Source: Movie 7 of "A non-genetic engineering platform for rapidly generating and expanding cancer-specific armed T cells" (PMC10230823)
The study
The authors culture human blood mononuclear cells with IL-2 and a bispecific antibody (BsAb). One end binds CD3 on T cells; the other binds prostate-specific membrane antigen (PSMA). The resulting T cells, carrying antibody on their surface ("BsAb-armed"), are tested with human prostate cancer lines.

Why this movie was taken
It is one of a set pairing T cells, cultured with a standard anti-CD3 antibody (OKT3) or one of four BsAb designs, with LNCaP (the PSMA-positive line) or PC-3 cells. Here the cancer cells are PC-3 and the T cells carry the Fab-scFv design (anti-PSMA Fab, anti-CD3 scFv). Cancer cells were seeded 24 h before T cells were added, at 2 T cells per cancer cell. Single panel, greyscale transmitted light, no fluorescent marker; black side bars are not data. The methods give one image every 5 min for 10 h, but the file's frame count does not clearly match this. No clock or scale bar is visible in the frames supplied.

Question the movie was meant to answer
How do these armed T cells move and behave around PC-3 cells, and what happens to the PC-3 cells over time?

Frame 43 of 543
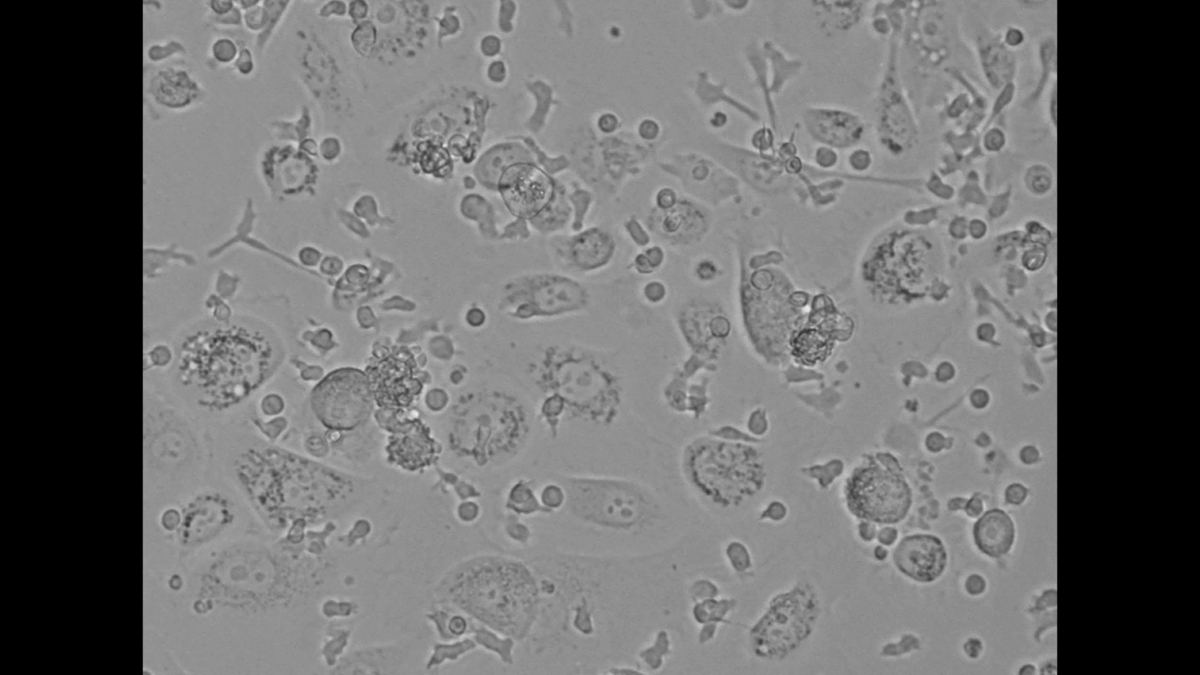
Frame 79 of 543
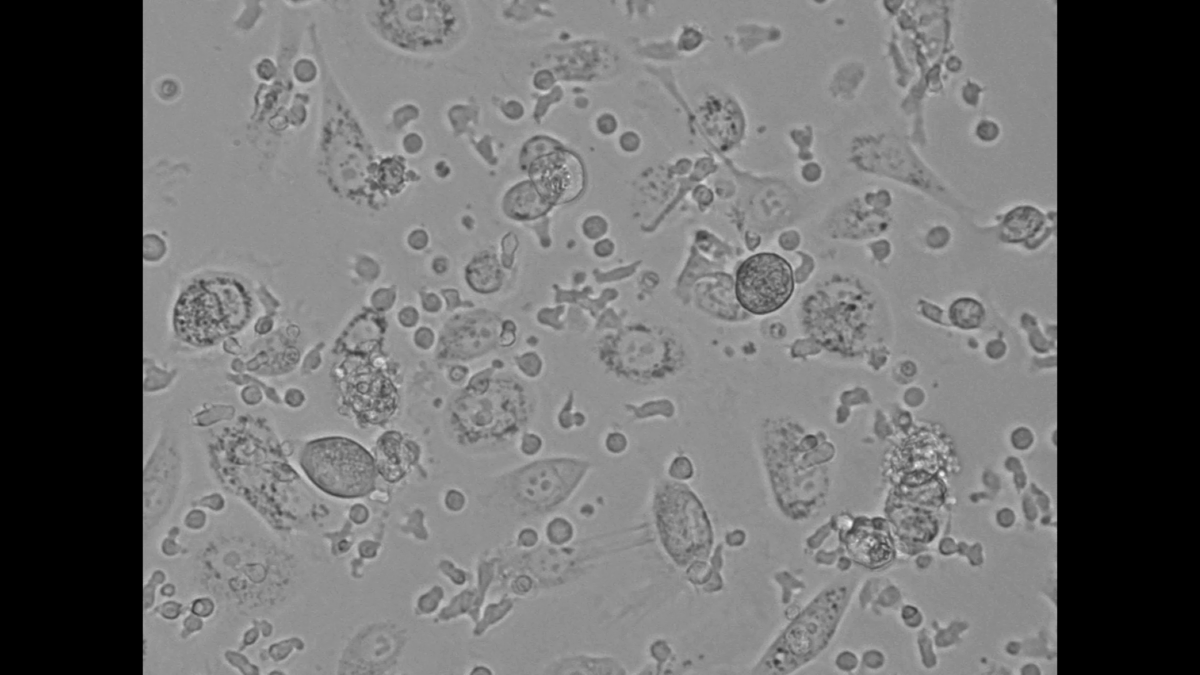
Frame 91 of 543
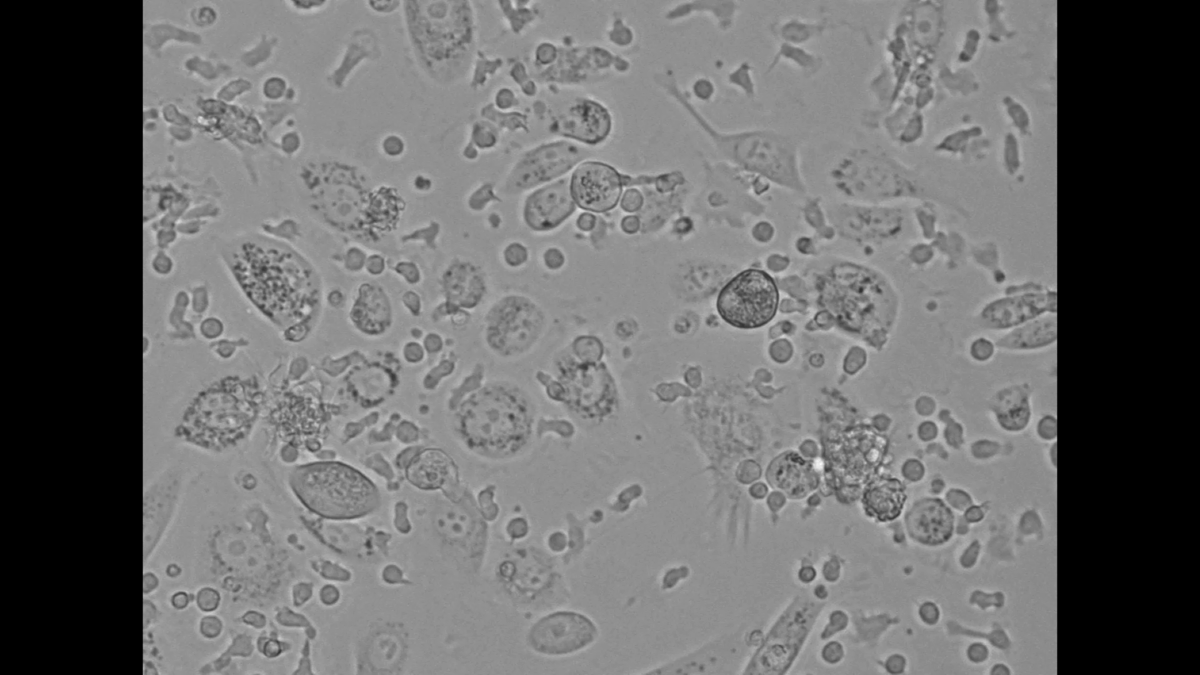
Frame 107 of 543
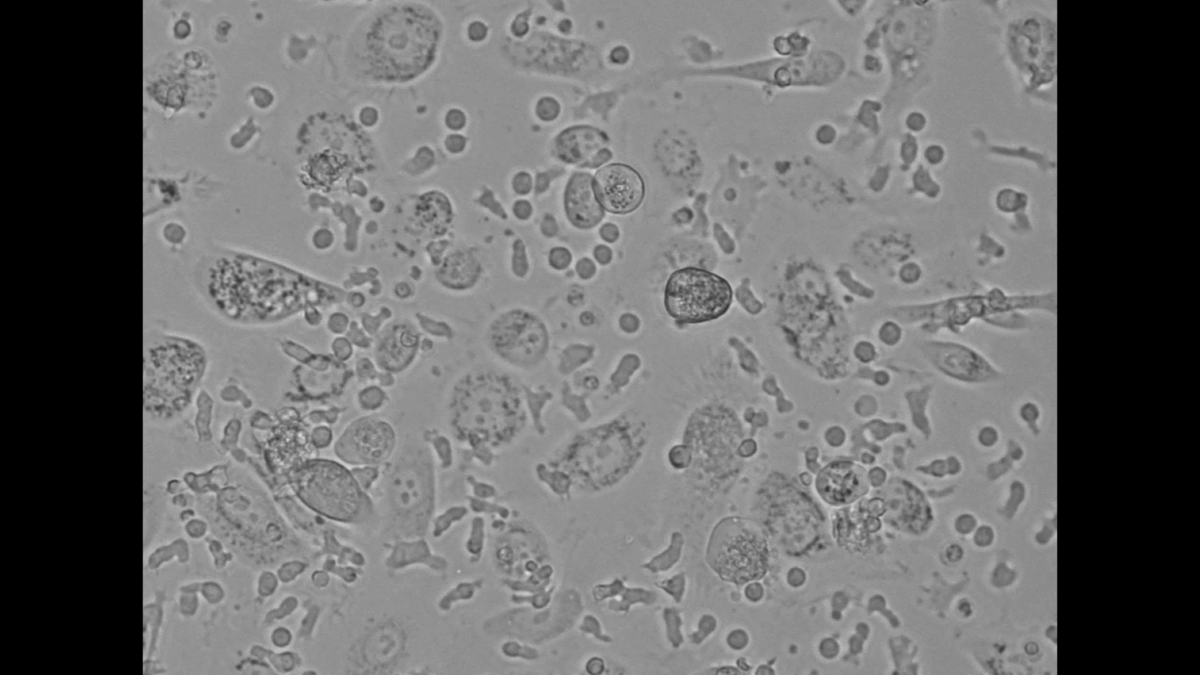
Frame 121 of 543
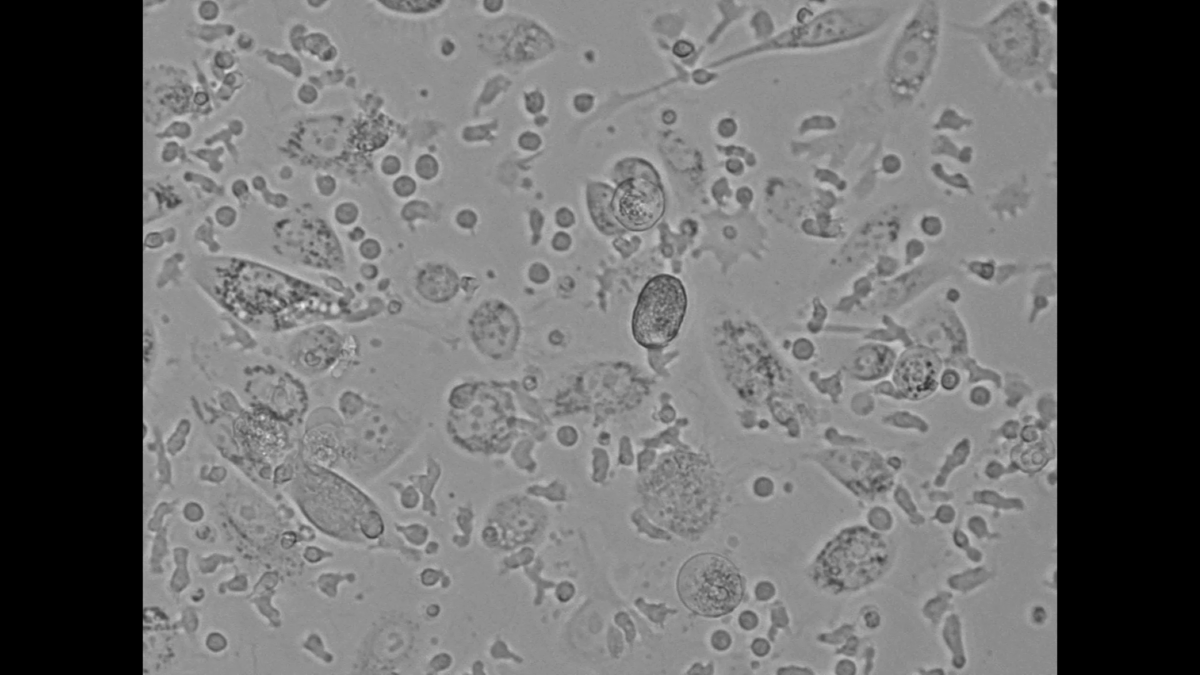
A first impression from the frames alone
Two large PC-3 cells retract early among T cells, but one slowly recovers while the other dies late. The elongated left cell retracts with paired bright vacuoles at 31 and is a smooth sphere at 43-47. It is oval by 62-107, then longer and flatter at 121-163, and a large pale spread body remains at that site to about 281. The notes left its fate open. The binucleate cell rounds by about 61, never respreads, blebs at 170-186 and balloons by about 193-201. Both had T cells and dying cells nearby. The first cell suggests very slow recovery from a strong injury-like contraction, over tens of distinct images. Repaired perforin damage, stress recovery or ordinary adhesion cycling could all explain it. The contrast may reveal a survival threshold.

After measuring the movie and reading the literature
One cancer cell recovers; another possibly fails division
Among wandering T cells, one long prostate cancer cell suddenly pulled in its tail, balled up and very slowly flattened and probably crawled again, while a second, two-nucleus cell that later died looks more like a cell that rounded up to divide and failed, so this pair (one cell each) does not show two outcomes of the same injury.

The tests that would decide the cause cannot be run here: there is no PC-3-alone movie and no DNA, calcium, repair or caspase marker. What follows rests on two cells, one of each fate.

PC-3 cells lack the target of these armed T cells, and the paper reports that they are not attacked. The first reader saw two large PC-3 cells contract among T cells, one recovering and one dying, and suggested a survival threshold after injury. The two fates are real. The comparison is not supported.

The left cell is one continuous cell, followed in every distinct image to 283. It begins long and flat, about 13,400 px2, with one nucleus. At frames 22-31 its tail snaps back toward the nucleus, and by 43-58 it is a smooth, dark-rimmed ball of about 3,600 px2. The dark rim, which reflects height, fades from about 42 to 12.5 grey levels by 175, while area reaches only about 5,400 px2, then slips to 4,100-4,900; the rim darkens again at 280. So by 281 it had flattened, unsteadily, without regaining its size. It then slides along the lower edge and a long crawling cell emerges, about 9,400-10,000 px2 at 403-427 and intact at 541. I put that identity at about 85%, because it is partly cut off between 289 and 350.

The paired bright 'vacuoles' are probably two T cells passing over or under the cell: one joins a process at the edge, and a similar body leaves by 43-46. T cells also touch the tail before it lets go, so a mechanical nudge is possible but untested. Interphase cells are known to round actively after partial loss of adhesion. Perforin repair fits poorly: published damage half-life is about an hour, and recovery here took about 120 images.

The binucleate cell did something else. Its nuclei disappear as it rounds, it leaves retraction fibres, stays a sphere, elongates with a slight waist, then blebs and balloons. Four spheres of the same look divide in three other movies. However, at least four others stayed round without dividing while watched, and this one had no clear furrow. Failed mitosis is the best reading at about 60%, no more.

So there is no matched pair and no threshold. One unusually slow respreading event in one cell remains, with no equal found in the sampled crops of four other movies. The file labelled as the OKT3/PC-3 control looks like a different culture, possibly swapped with Movie 1, and the image of figure S6 could not be opened. Interest is low.

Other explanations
1. Sublethal perforin hit with repair (left cell), about 12%. For: T-cell contact just before; two neighbours bleb and die at 31-43, so some PC-3 cells do die here. Against: the paper shows about zero PC-3 cytotoxicity and perforin and granzyme similar to control T cells; published damage half-life about 57 min, much shorter than this recovery; no swelling or blebs. Perforin was not measured in this cell.
2. Mitosis or slippage of the left cell, about 7%. Against: single nucleus before and after, faintly during; rounding starts at the tail.
3. Stress or debris from dying neighbours, about 11%. For: debris touches it from 37. Against: retraction began at 22-25, before contact.
4. Track swap: about 3% to frame 281, about 15% for the late spindle (separate from the cause list).
5. Binucleate cell killed by T cells, about 20%. For: T cells touch it repeatedly at 40-100. Against: no blebs for over 30 images; many PC-3 cells are touched and live.
6. Binucleate cell: interphase detachment, then death, about 20%. The non-dividing spheres in the other movies favour keeping it open.

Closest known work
NEAREST, opened at passages: PMC10165398, interphase HeLa cells actively round after partial de-adhesion, leave retraction fibres, and can respread when replated. Same: rounding outside mitosis and ability to spread again. Differs: enzyme-induced, HeLa, minutes, no T cells. What is left as new: one PC-3 cell doing so spontaneously among T cells, with recovery over about 120 images.
PMC8410835 (opened at passages): T cells deliver reversible sublethal damage that adds up to death or decays with a half-life of about 57 min. Same: target survives T-cell contacts. Differs: antigen-specific killing with reporters, faster recovery, no such retraction in the passages read.
PMC6120658 (abstract only): apoptosis during prolonged mitosis; related to the binucleate cell, no T cells.
PMC7614879 (abstract only): mitotic rounding and respreading in Ras cells.

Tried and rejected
Bright vacuoles as injury: rejected, they look like T cells entering and leaving. Different cell after 121: rejected by the image-by-image track. Drift as the cause of apparent movement: stage jitter is only vertical and returns. First ellipse fits were misplaced and redone, where several still sit a few pixels off (70, 121, 175). Late outlines in a check are approximate, and the 475 outline fits poorly and is not used. Automatic segmentation of the right cell failed at 160, 169, 178-187, 220 and 232, and its 166 fit (1,838 px2) is unreliable. A like-for-like retraction and recovery in files 1, 8, 9, 10 was not found in the crops sampled, a weak negative; tail retraction without rounding was seen once in file 10 (304-352) and partial contraction with respreading once in file 1 (1-157). Non-dividing smooth spheres were found and lowered the mitosis reading. T-cell contact time was not counted.

